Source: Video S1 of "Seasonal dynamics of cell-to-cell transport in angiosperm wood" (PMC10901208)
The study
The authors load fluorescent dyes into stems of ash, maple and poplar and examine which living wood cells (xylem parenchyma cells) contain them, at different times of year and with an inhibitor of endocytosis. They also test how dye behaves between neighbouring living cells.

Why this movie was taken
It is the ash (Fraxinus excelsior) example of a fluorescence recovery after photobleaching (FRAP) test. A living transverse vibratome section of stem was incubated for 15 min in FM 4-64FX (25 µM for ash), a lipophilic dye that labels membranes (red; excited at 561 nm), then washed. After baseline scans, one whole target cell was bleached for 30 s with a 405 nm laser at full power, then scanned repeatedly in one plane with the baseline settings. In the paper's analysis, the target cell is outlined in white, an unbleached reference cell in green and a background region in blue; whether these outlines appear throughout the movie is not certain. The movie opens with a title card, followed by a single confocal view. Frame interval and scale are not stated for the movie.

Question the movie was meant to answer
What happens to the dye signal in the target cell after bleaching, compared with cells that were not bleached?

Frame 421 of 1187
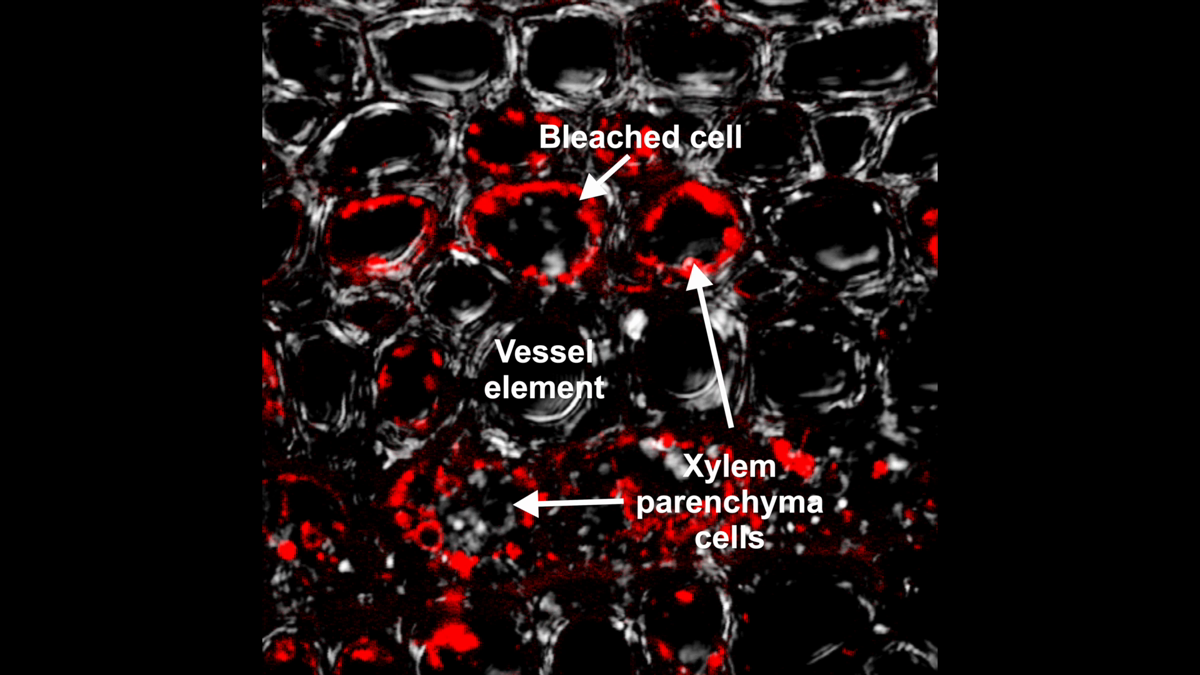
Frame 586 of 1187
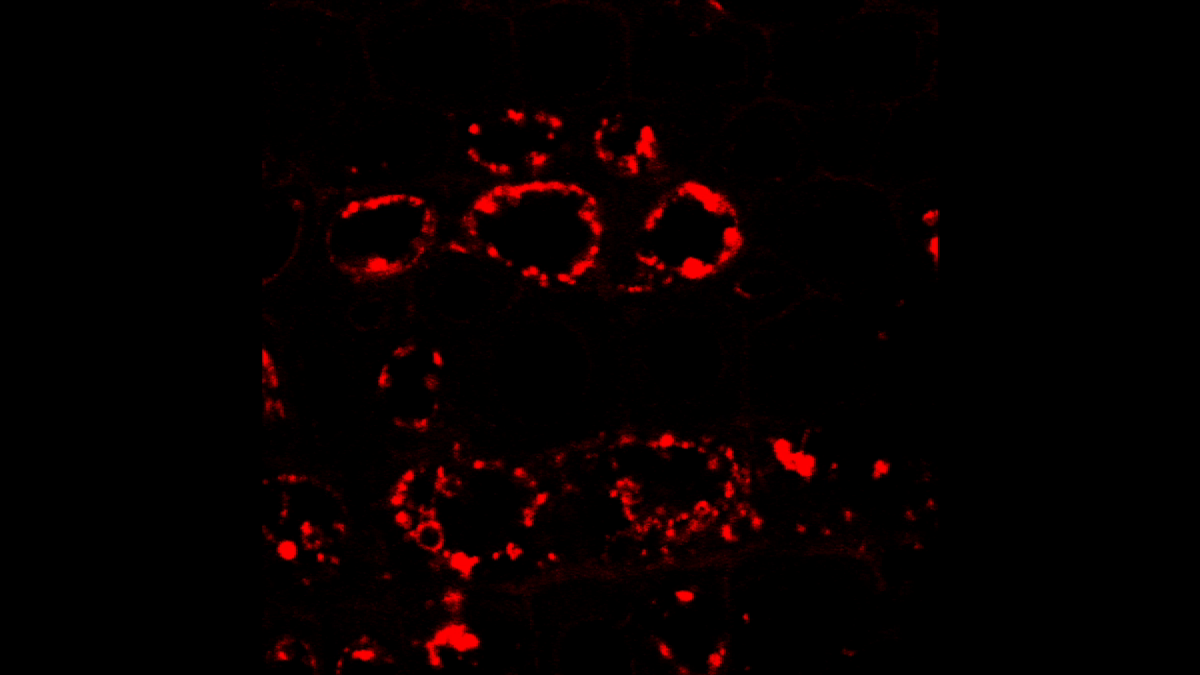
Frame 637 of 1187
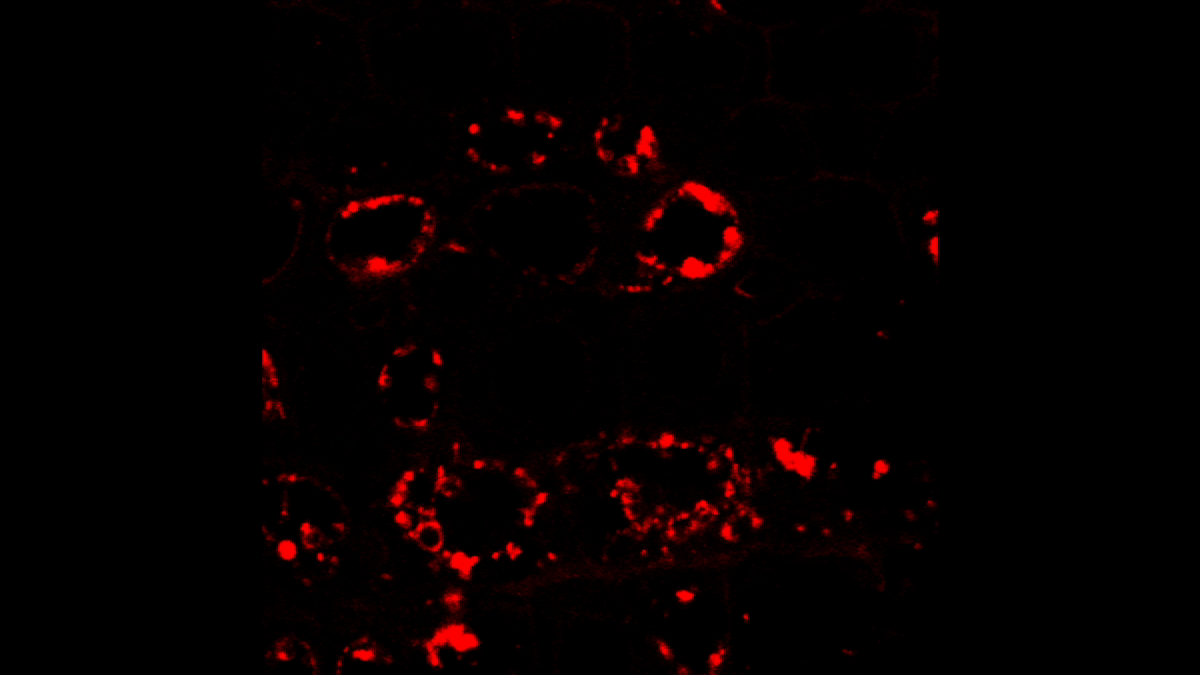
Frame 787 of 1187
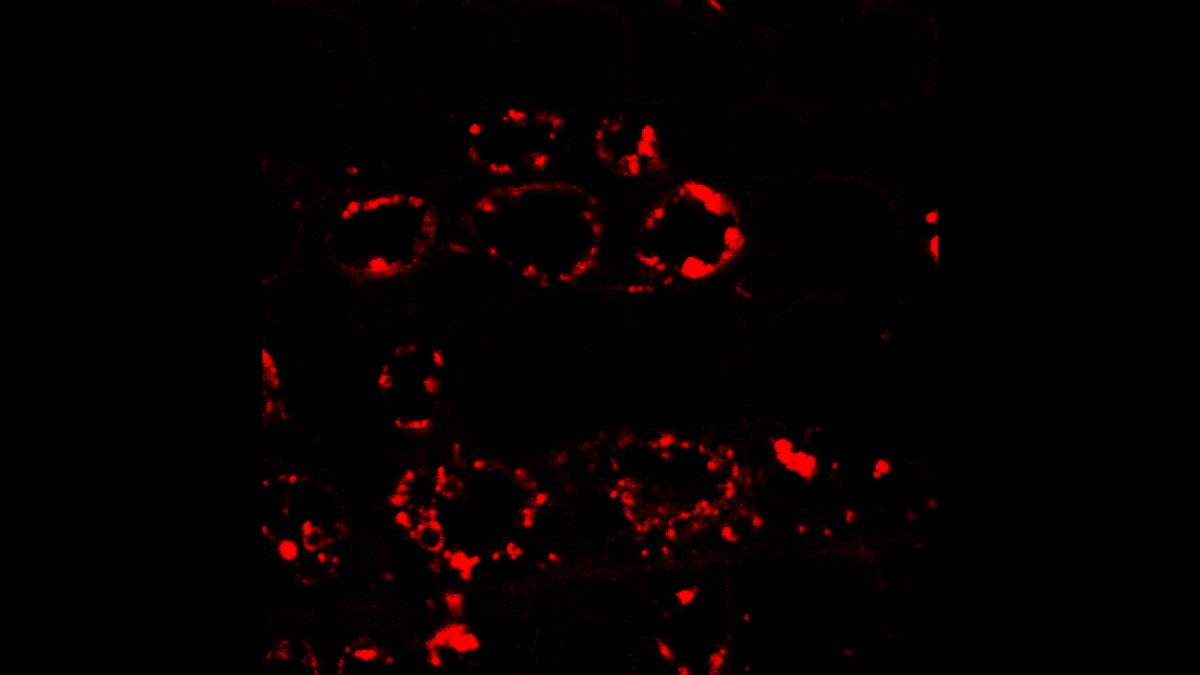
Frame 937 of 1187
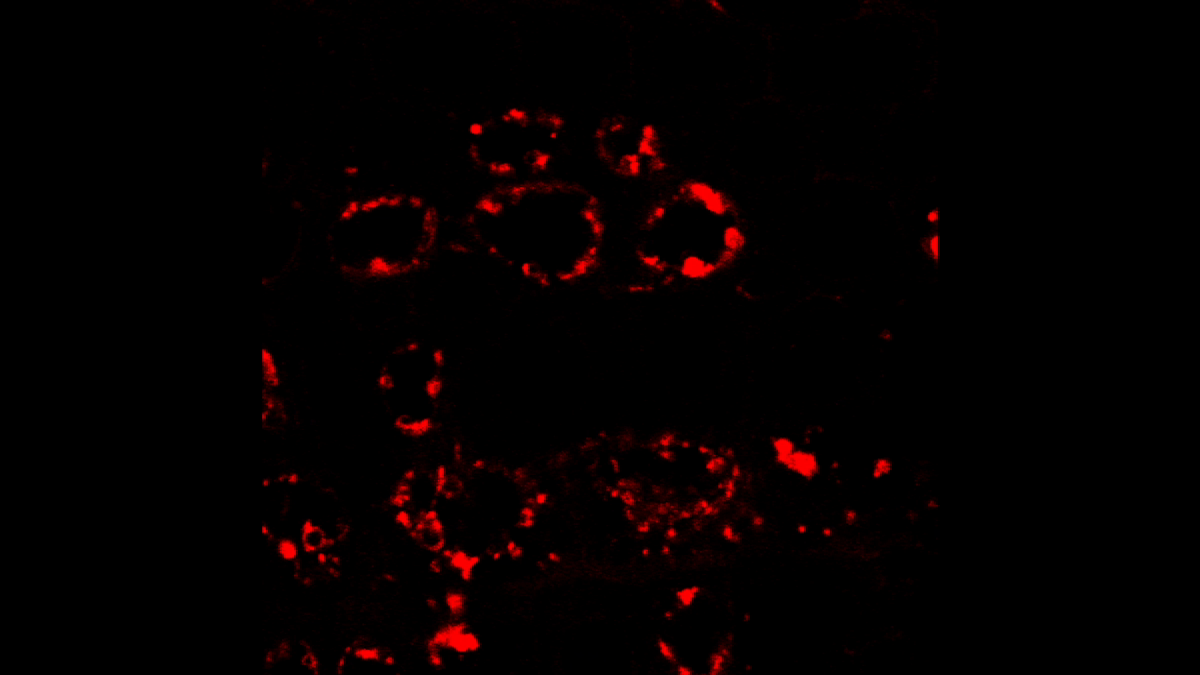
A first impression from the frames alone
Beads relight in place, without a travelling front, while staying still. From the first changing scans the edge brightens smoothly, fastest at first, and many beads reappear where they stood before the bleach. Dye delivered by moving organelles should put new beads in new places, and dye entering at one pit should give a front. Neither is visible. Either stationary compartments receive dye from a diffuse pool faster than the scans resolve, or the dye itself partly recovers from a dark state. FM 4-64FX exchange between apparently stationary organelles would be notable because the dye is expected to stay in membranes and move mainly by vesicle traffic.

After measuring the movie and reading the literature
Bleached wood-cell spots relight where they stood
In both filmed wood cells (one ash, one poplar) whose membrane dye was bleached, the dye spots brightened again mostly where they had been, but the films cannot tell whether fresh dye came from the same cell, from its neighbours or partly from dye waking from a dark state.

The decisive tests, bleaching fixed tissue, imaging the cell in depth and blocking vesicle traffic, are not in these movies, so the cause stays open. What can be seen is where the signal returns.

In 2 of 2 bleached cells it returns mostly at the old spots. In ash, 90% of 21 spots at frames 741-751 lie within 5 px of a baseline spot, against about 20% when the pattern is rotated, and the gained signal follows the baseline pattern. In poplar, 16 of 16 spots match near frame 900, against 20% for shifted patterns. A warning belongs here: bleaching was incomplete, and 67% of ash and 15 of 18 poplar residual spots were already in place. Recovery starts near frame 690; 637-689 is a held image. Ash spots move no more than in unbleached cells, apart from one jumping bead, and after frame 1000 the pattern coarsens.

The claim of no front needs narrowing. The poplar cell gains nearly evenly along most of its length. In ash, the lower arc rises about twice as fast for 30 frames. Planted fronts show that a crossing of about 20-40 frames would look like this; one of 80 frames would have been seen and was not. Weaker bleaching there explains part of the bias.

Could the dye simply wake from a dark state? Then all places should regain a like share. In ash they do not: at frame 745 the spread between sectors is 0.42, against 0.05-0.17 in unbleached cells. Later the contrast is weak, because unbleached cells become uneven too. The even gain in poplar suits a dark state, although one bleached site there stays dim. An equal component could supply up to about half of the early ash gain.

I therefore favour relabelling of standing compartments by unbleached dye, at about 0.55. A connected membrane, vesicles too small to see, the same cell above and below the plane, or neighbours could supply it. Two unbleached cells brighten, so focus or leftover dye may add. The paper's reading of passage between cells is not shown by one optical plane.

The paper plots only whole-cell recovery; its Fig. 4C,D show spots returning, without comment, and Fig. S9 has no FRAP. FM 4-64 recovery is known in animal plasma membrane. New is only the sub-cellular pattern, in two cells.

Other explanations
(1) Dark-state recovery as MAIN cause: about 0.15. For: same sites, smooth early rise, no slow front, nearly level gain in poplar x 380-540. Against: ash sector CV 0.42 at 745 against 0.05-0.17 in unbleached cells; poplar x 600-620 stays low. An equal share could still be about half of the ash gain at 745 (minimum 0.10, mean 0.22) and a third at 847 (0.12, 0.34), if dose and dark fraction are even. No fixed control.
(2) Same cell out of plane as source: about 0.5; overlaps the best explanation. For: single plane, near-level refill. Untestable here.
(3) Neighbouring cells through pits (the paper's reading) as main source: about 0.3. For: left ash neighbour fades to 46% (others about 54-66%); poplar left neighbour to 37% against 53% for the other ray; the early one-sided rise in ash. Against: no entry from the ends in poplar. Dim, unsaturated pixels could also explain the fades.
(4) Arrival of visible new organelles as main cause before 900: about 0.1. One moving bead; most peaks match. Late coarsening is compatible with it.
(5) Focus change or uptake of leftover dye as substantial contributor: about 0.15. For: two unbleached cells brighten. Against: most unbleached cells fade.
(6) Vesicles below resolution: not separable.
These overlap and do not sum to one.

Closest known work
Nearest opened: PMC6281678, FM 4-64 FRAP in 3T3 plasma membrane, 40% recovery with tau 4 s without the near-infrared laser. Same: dye family and rapid return. Differs: animal cell, membrane patch, dye in the medium; its fixed FM 4-64FX control tests the laser effect, not FRAP. PMC10901208 (source, opened): same movies, whole-cell only. PMC11635288 (opened): BCECF FRAP shows standing plant vacuole tubes refilling through connections; not FM dye recovery. PMC4169462 (abstract only): fluorescent-protein dark states distort FRAP. What is left as new: only where in the cell FM 4-64FX returns, in 2 wood cells. My searches cover open titles and abstracts.

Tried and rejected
Frame 644 as start: held image to about 690. A blanket "no front": narrowed after planting fronts; crossings of about 20-40 frames in ash remain possible. Late regain to full brightness as evidence against a dark state: dropped, since unbleached sectors also reach 1.03-1.35 of baseline at 1000. Growing bead contrast as proof of loading: rejected. Lateral drift as cause: too small. Fig. 4E as the movie's clock: different field. Diffuse-first stage: not seen.

